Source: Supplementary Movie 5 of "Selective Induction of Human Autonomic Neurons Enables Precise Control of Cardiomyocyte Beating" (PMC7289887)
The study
The authors turn human pluripotent stem cells into autonomic nervous system progenitors with small compounds and BMP4, then change plating density and neurotrophic factors to steer them towards sympathetic-like or parasympathetic-like neurons, and test the neurons' properties in culture.

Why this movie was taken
It is one of a pair of drug tests, one on each neuron type. This one shows a culture made with the parasympathetic-like protocol (low cell density, high BDNF and CNTF). The culture was treated with 100 µM 6-hydroxydopamine (6-OHDA), a toxin specific for catecholaminergic neurons; the methods give 1 h of treatment, then fresh medium. It is not stated whether filming includes that hour. Green is GFP from a lentivirus with the human Synapsin-1 promoter, which labels neurons. Single panel, no printed clock or scale bar. The caption gives 5-min intervals for approximately 20 h, but the file has 395 frames, which would be about 33 h at that interval, so the exact timing is unsure. The cell line and culture day are not stated.

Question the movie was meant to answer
What happens to the cell bodies and neurites of these neurons, if anything, over the hours of imaging with 6-OHDA treatment?

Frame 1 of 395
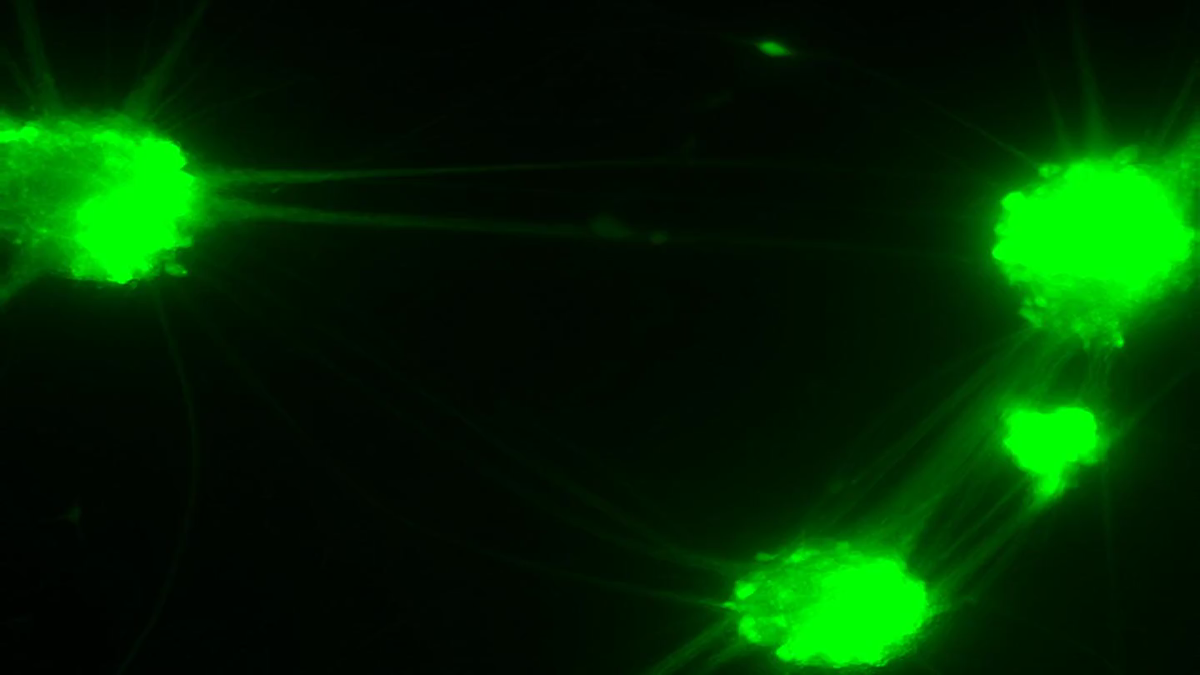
These neurons, made from human pluripotent stem cells under parasympathetic-like conditions, have gathered into ganglion-like clusters wired together by bundled neurites. Synapsin-1-driven GFP fills their cell bodies and processes. Three large clusters and a smaller one hold most of the labelled somata, packed so densely that the saturated signal hides single cells except at the ragged edges. Long fascicles span the gap between the distant clusters, and a broad sheet of finer neurites joins the two large neighbours beside the small cluster. Their straight course suggests they are under tension, as neurites adhering to one another and pulling on clusters usually are.

The experiment asks whether 6-OHDA harms this network. In catecholaminergic neurons, noradrenaline or dopamine transporters import the toxin, which oxidises into quinones and reactive oxygen species and damages mitochondria; neurites typically bead and break, and somata may then die. Cholinergic parasympathetic neurons should take up little, although 100 µM can also generate peroxide outside cells, so selectivity is not guaranteed.

At this point the network looks intact: the bundles are continuous, without obvious widespread beading, and the clusters remain compact and brightly labelled. The few small bodies along the long fascicles could be single cells or swellings. Whether toxin is already present is unknown, so this is a reference state rather than a certain pre-treatment baseline.

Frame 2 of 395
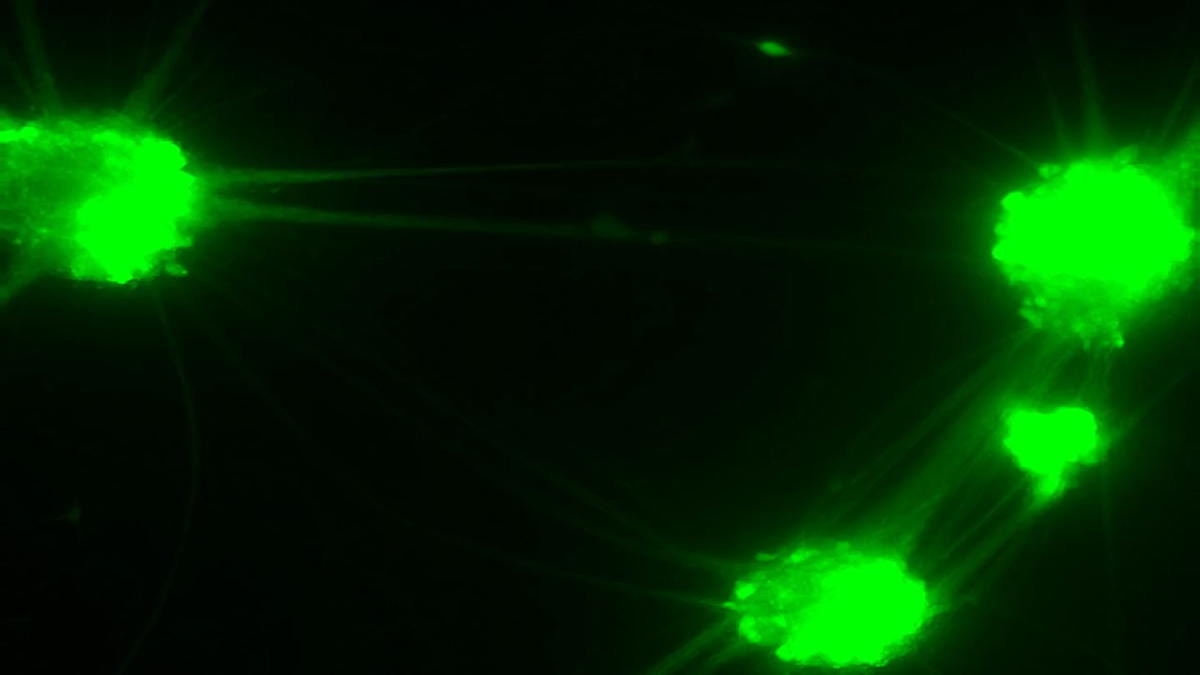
The neurons show nothing new here, because this frame repeats the first picture: no time has passed, so neither the steady clusters nor the unbroken fascicles can be read as survival. The small bodies along the long fascicles likewise cannot yet be sorted into cells or swellings.

Even a genuine five-minute step would say little about sensitivity to 6-OHDA. In cultures of midbrain neurons given 60 µM 6-OHDA, mitochondria slow and depolarise early, movement being halved by 30 min, but microtubule tracks stay intact for about 6 h and are broken in most axons, dopaminergic or not, by 24 h [PMC4016665]. An early injury could therefore be present without any change in shape, and neurons without the catecholamine transporters are not automatically safe. Saturated signal inside the clusters would also hide modest GFP loss there, making the thin neurites and the edge cells the more informative places to watch.

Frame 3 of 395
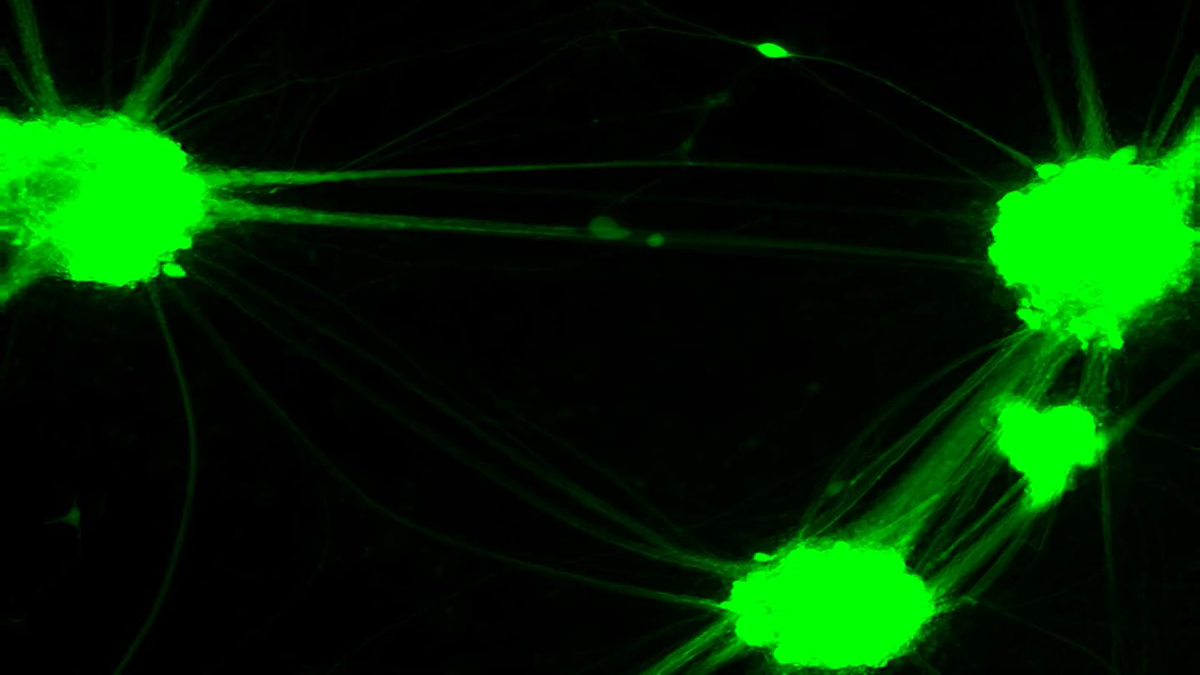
The neurons have probably not changed; sharper focus now reveals more of the wiring they already had, clearing the haze between clusters while the thin neurites and cluster edges brighten. Growth cones advance at most tens of micrometres per hour, so they could not have laid down these long neurites in one five-minute step, and no reporter could build up so abruptly everywhere.

The network is denser than it first appeared. Both long fascicles can be followed to the far cluster, further curved bundles join the distant clusters, and fine single neurites fan out from the somata. A solitary spindle-shaped neuron sends thin processes towards two clusters, bridging them outside the main bundles. The rounded bodies on the lower fascicle keep their places and look more like attached cells than swellings, though this is uncertain; the larger one appears as a dim round profile overlapping a flatter one that hugs the bundle.

The thin neurites show no widespread beading or breaks, so axonal injury is not evident yet. This view is a better structural reference than the blurred opening, which could have hidden fine beading.

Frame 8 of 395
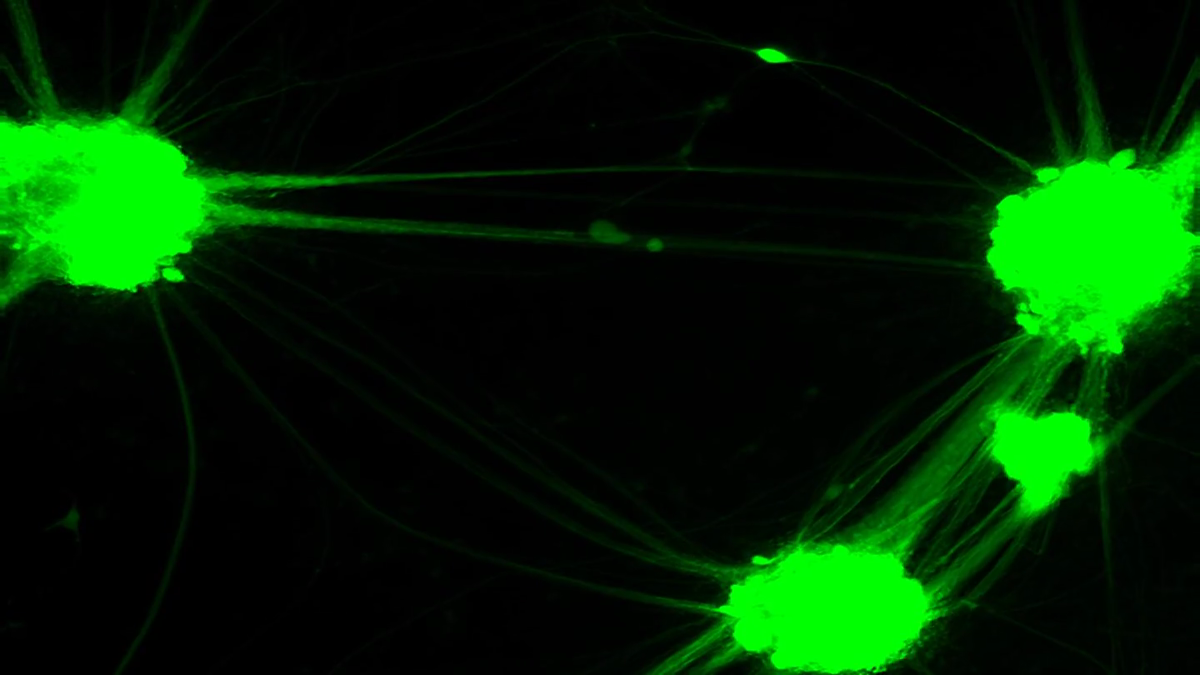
The small cluster is being drawn sideways towards the broad neurite sheet, and may be tightening slightly. Over this quarter of an hour it moves gradually relative to the large clusters, beyond the shared downward drift of the field, and its side facing away from the sheet shifts more than the near side. Unequal pull from the attached neurites is a likely cause, since neurons and any unlabelled support cells generate actomyosin tension and a small, lightly anchored group yields more easily than a large one. Slight dimming at its saturated edge could exaggerate the narrowing.

This is not clear toxicity: the strands around the cluster remain attached, the long fascicles are continuous, and the solitary neuron keeps its spindle-shaped soma and its processes. The short strands between the small cluster and its upper neighbour are finely granular, which could be early beading, transported cargo or normal varicosities. Without spread or breakage, it is weak evidence of 6-OHDA injury.

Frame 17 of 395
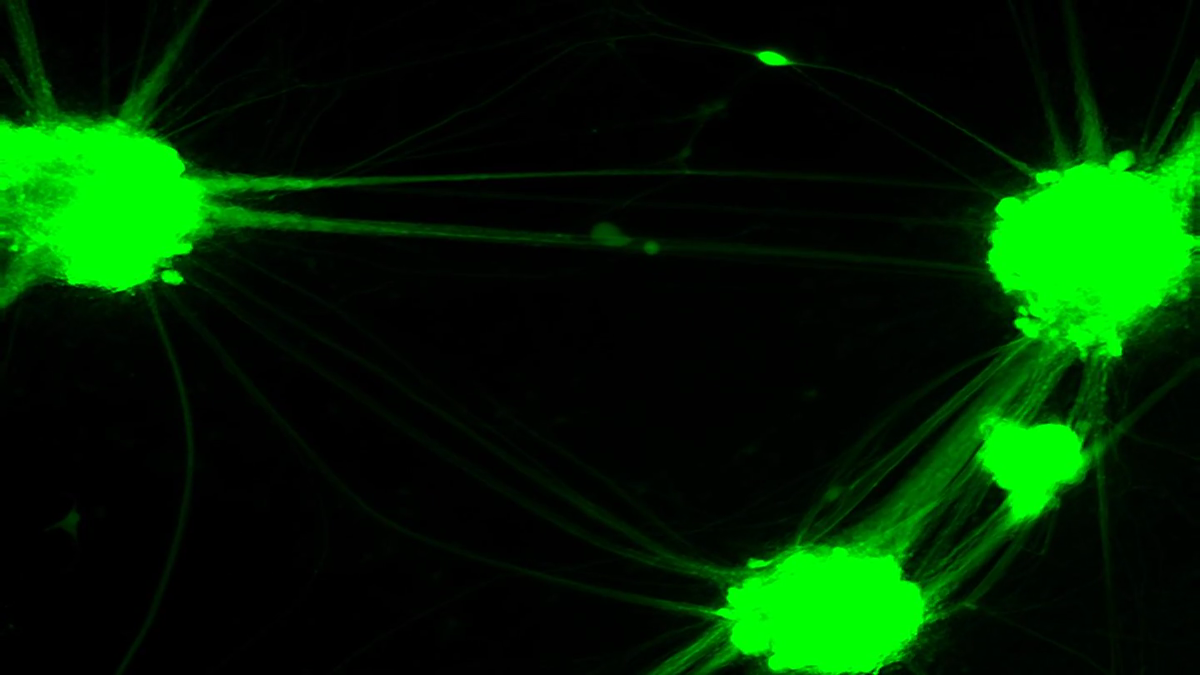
The small cluster continues to be pulled towards the broad neurite sheet and now also away from its upper neighbour, moving steadily rather than in one jump over this half hour. Its neurons are rearranging as they go: the notch between the two upper lobes becomes shallower, though a side lobe still projects, while the tapered end facing the lower cluster persists. This fits a cohesive group of cells being rounded by adhesion and actomyosin tension while its neurites tow it, although rotation could also alter the outline.

The strands to the upper neighbour stay attached as the gap widens. Their fine granularity persists, making a momentary focus change less likely, but stretching, normal varicosities, cargo and early injury remain possible. The long fascicles and the solitary neuron's thin processes remain continuous, and the large clusters keep their edge cells. Remodelling is therefore local, with no network-wide neurite fragmentation or evident loss of somata that would indicate 6-OHDA toxicity.

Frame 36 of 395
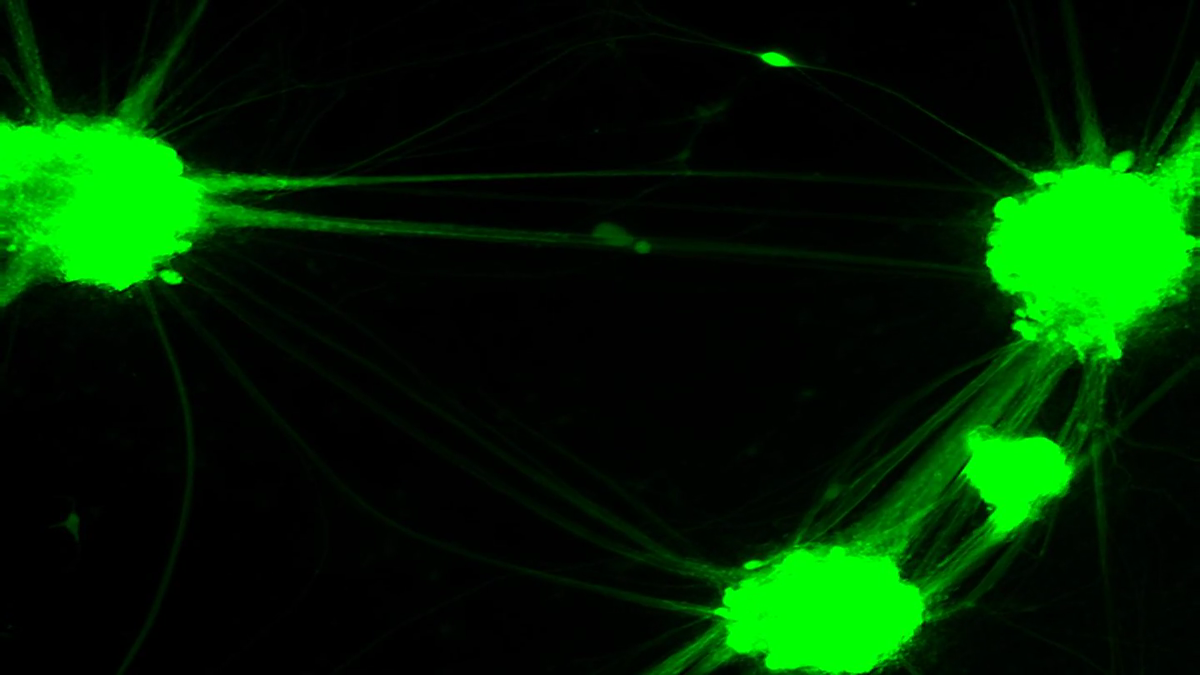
The small cluster is still being towed, now diagonally along the broad neurite sheet towards the lower large cluster. It moves slowly and steadily over about 65 minutes, while both large clusters barely shift. The net pull probably comes from the bundle at its tapered end, with tension or whole-group migration as possible drivers. The strands to the upper neighbour span a longer gap without breaking, so stretch or added length accommodates the movement. Its side lobe still projects beside a shallow notch.

On the lower long fascicle, the smaller rounded body creeps towards its larger companion while the bundle stays continuous. This favours a cell migrating along the axons over a fixed swelling, although a mobile swelling is not excluded.

The solitary neuron keeps its soma and thin processes, and granularity in the short strands has not clearly spread. The network shows active remodelling without evident 6-OHDA degeneration so far.

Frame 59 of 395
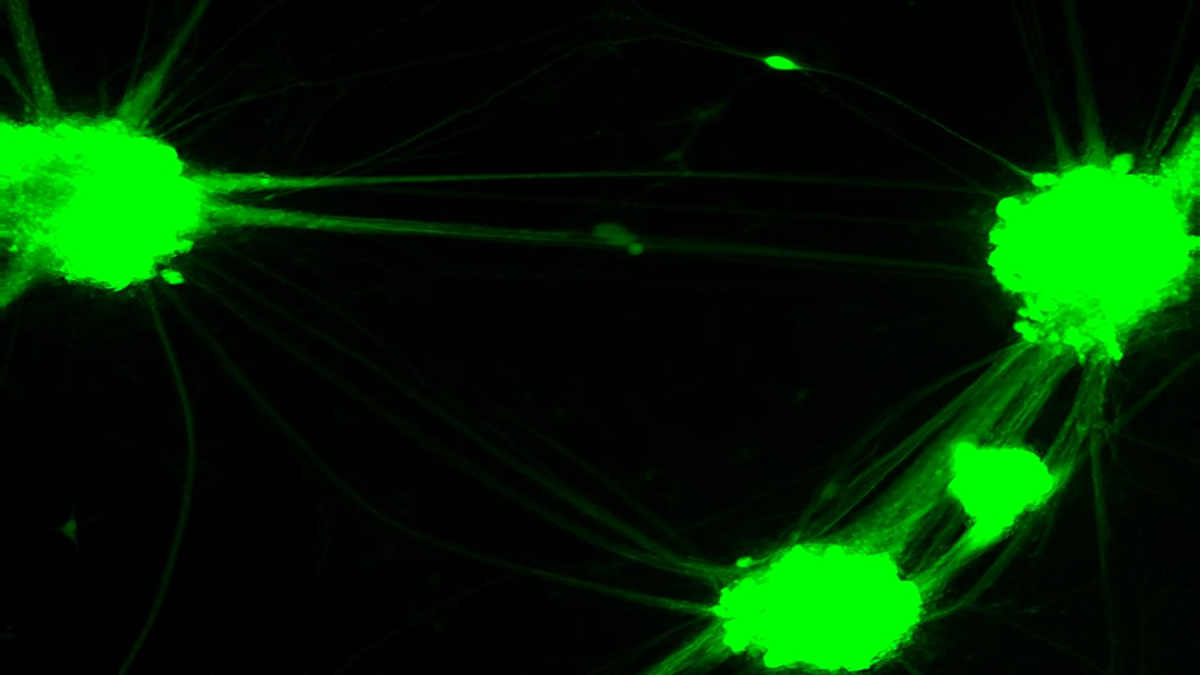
The small cluster keeps travelling towards the lower large cluster over about 75 minutes, while the upper and distant clusters hardly shift. Its trailing shoulder is now drawn to a point where strands from the upper neighbour attach, as expected if those strands resist the pull. Its side lobe brightens and looks more solid, so neurons are probably packing into it, although a change in depth could do the same.

Single cells are moving too. The solitary neuron's soma edges along its own process towards the upper cluster, probably by soma translocation or process tension, and its thin processes stay continuous. A faint branched cell above the upper long fascicle slides its soma towards the distant cluster. The smaller body on the lower fascicle creeps up beside its companion, strengthening the migrating-cell reading. A cell at the lower cluster's edge moves slowly outward, away from the small cluster, partly carried by the cluster's own slight shift that way.

The fascicles remain continuous and granularity has not clearly spread, so this motility gives no evident sign of 6-OHDA degeneration, though delayed injury is still possible.

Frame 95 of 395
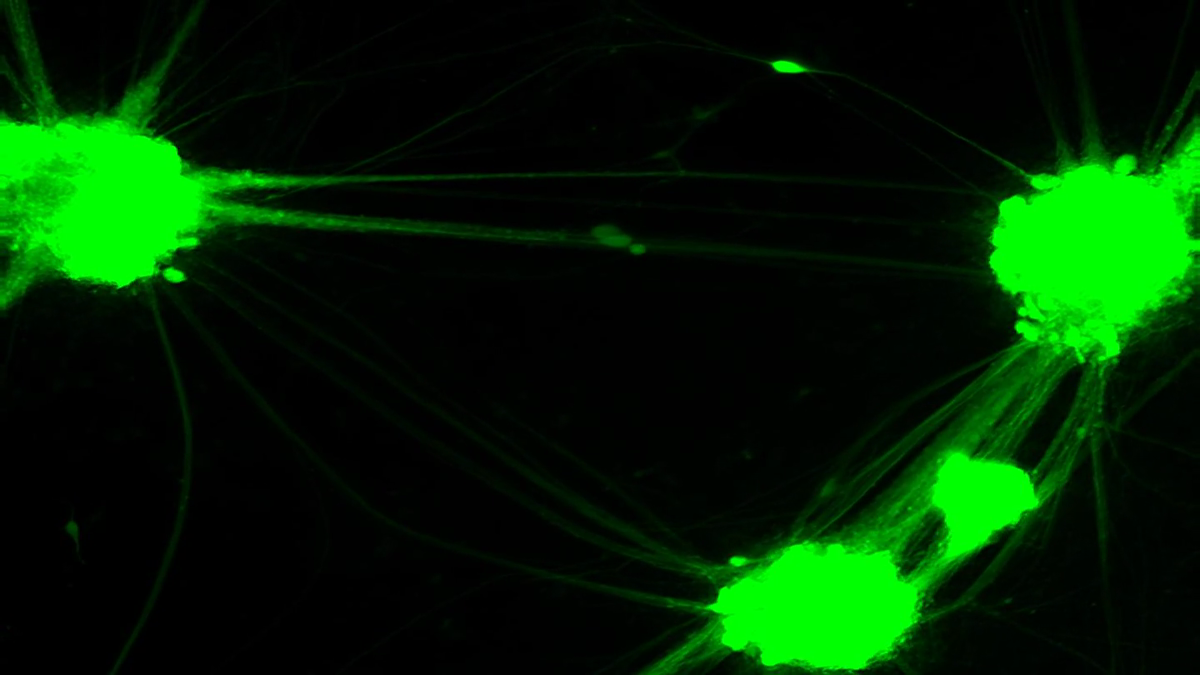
The small cluster keeps closing on the lower large cluster over about two hours, but more slowly, shortening the span from its tapered end while the strands behind it lengthen without breaking. It has now travelled about its own diameter since the network came into focus, some five hours ago, and the slowing is what rising resistance from stretched strands or crowding ahead could produce. Its side lobe merges further into the body, so its neurons are probably compacting under cell adhesion and cortical tension.

Single cells stay motile. The solitary neuron's soma advances further towards the upper cluster, the branched cell's soma keeps sliding towards the distant cluster, and the lower cluster's edge cell stretches outward. A second cell now protrudes from the distant cluster's margin. A faint star-shaped cell beyond that cluster withdraws its side process and narrows onto a tapered one, as a repolarising or migrating cell would. The smaller body on the lower fascicle halts beside its companion, where the dim round profile and the flatter one now look like two overlapping cells.

Puncta on the short strands look a little more distinct, perhaps varicosities, cargo or mild beading, but the bundles and thin neurites remain continuous. Sustained movement argues against widespread energy failure, leaving no clear 6-OHDA damage so far.

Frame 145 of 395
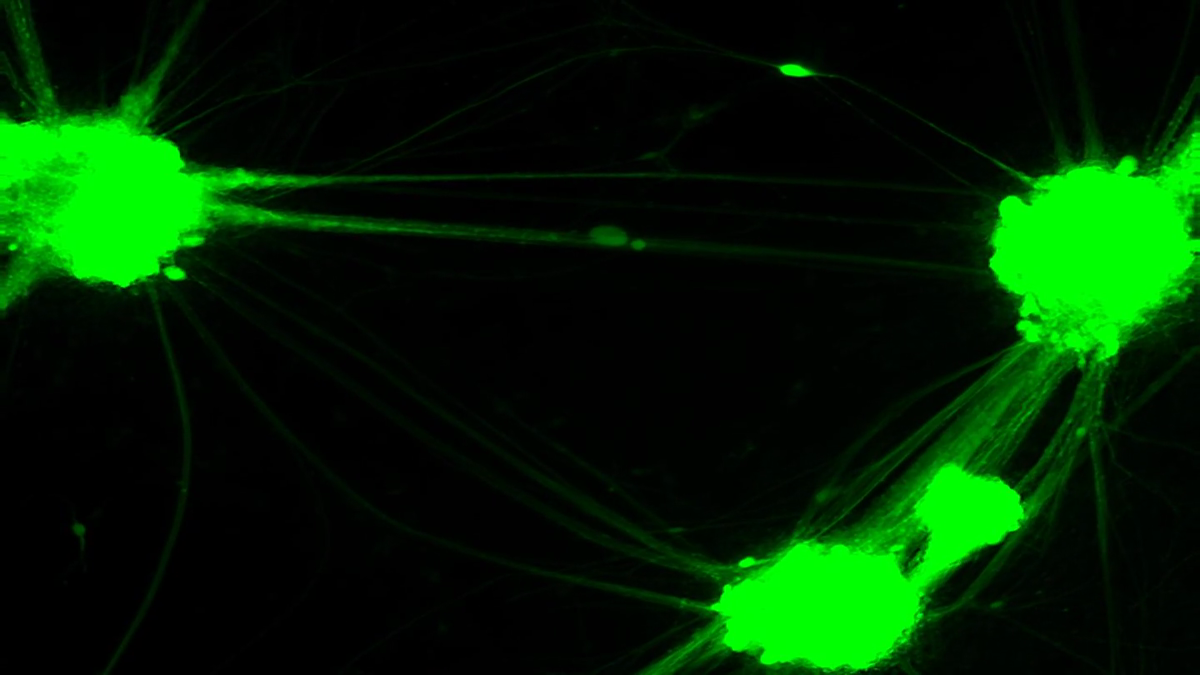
The small cluster is joining up with the lower large cluster rather than only approaching it. Over about two and three-quarter hours it advances, still slowing, as the lower cluster shifts slightly towards it, and the bridge at its tapered end grows thicker and brighter while the neurite-free gap beside it narrows. Neurites are probably bundling there under tension, perhaps with somata entering the bridge; brighter GFP alone cannot separate these. In confined rat hippocampal cultures, somatic clusters linked by straight fascicles likewise migrate into each other and merge, probably through mechanical coupling [PMC3222678].

Adhesion and tension also seem to be reshaping other places. The edge cell of the lower cluster draws back close to the margin, while loose somata under the upper cluster look more closely packed. The smaller body on the lower fascicle remains beside its companion, the branched cell's soma moves on towards the distant cluster, and the solitary neuron's soma creeps on towards the upper cluster with its processes intact.

Puncta along the stretched sheet persist without multiplying, so mild beading remains possible, but the strands are unbroken. The network still shows no overt 6-OHDA degeneration.

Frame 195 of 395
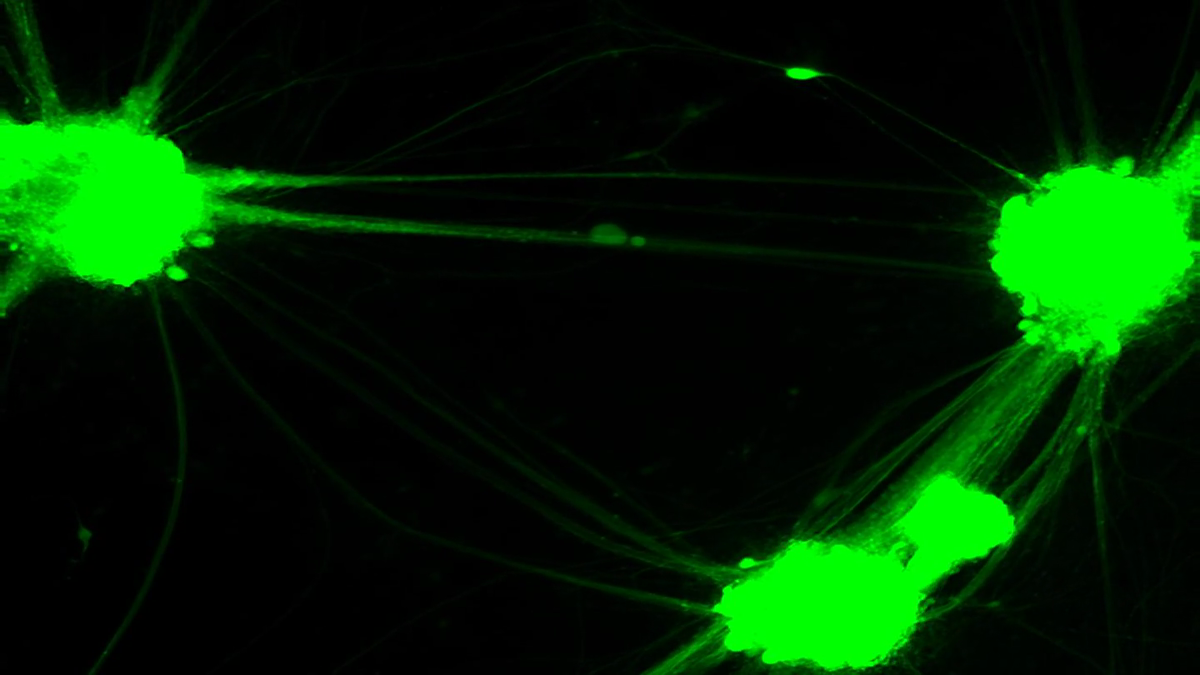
The small cluster is fusing with the lower large cluster. Over nearly three hours the bridge shortens and widens into a thick neck, while the neurite-free gap beside it shrinks gradually to a narrow cleft. The small cluster's body moves in as a unit without shedding cells, as cohesive aggregates do when adhesion and actomyosin tension reduce their exposed surface. The neck's breadth makes entry of somata more plausible than neurite bundling alone, but saturated GFP still hides the individual cells.

Behind it, the strands to the upper neighbour lengthen again and stay continuous, and their puncta have not clearly multiplied or coarsened, which favours varicosities or cargo over progressive beading. A few bright puncta do stand out on the curved bundle beneath the distant cluster, but that bundle is unbroken. The solitary neuron's soma still creeps towards the upper cluster with its processes intact, the branched cell's soma keeps sliding towards the distant cluster, and an edge cell of that cluster protrudes further.

Labelled neurons thus keep their neurites and motility with no evident 6-OHDA degeneration, although death inside the saturated clusters would be hard to see.

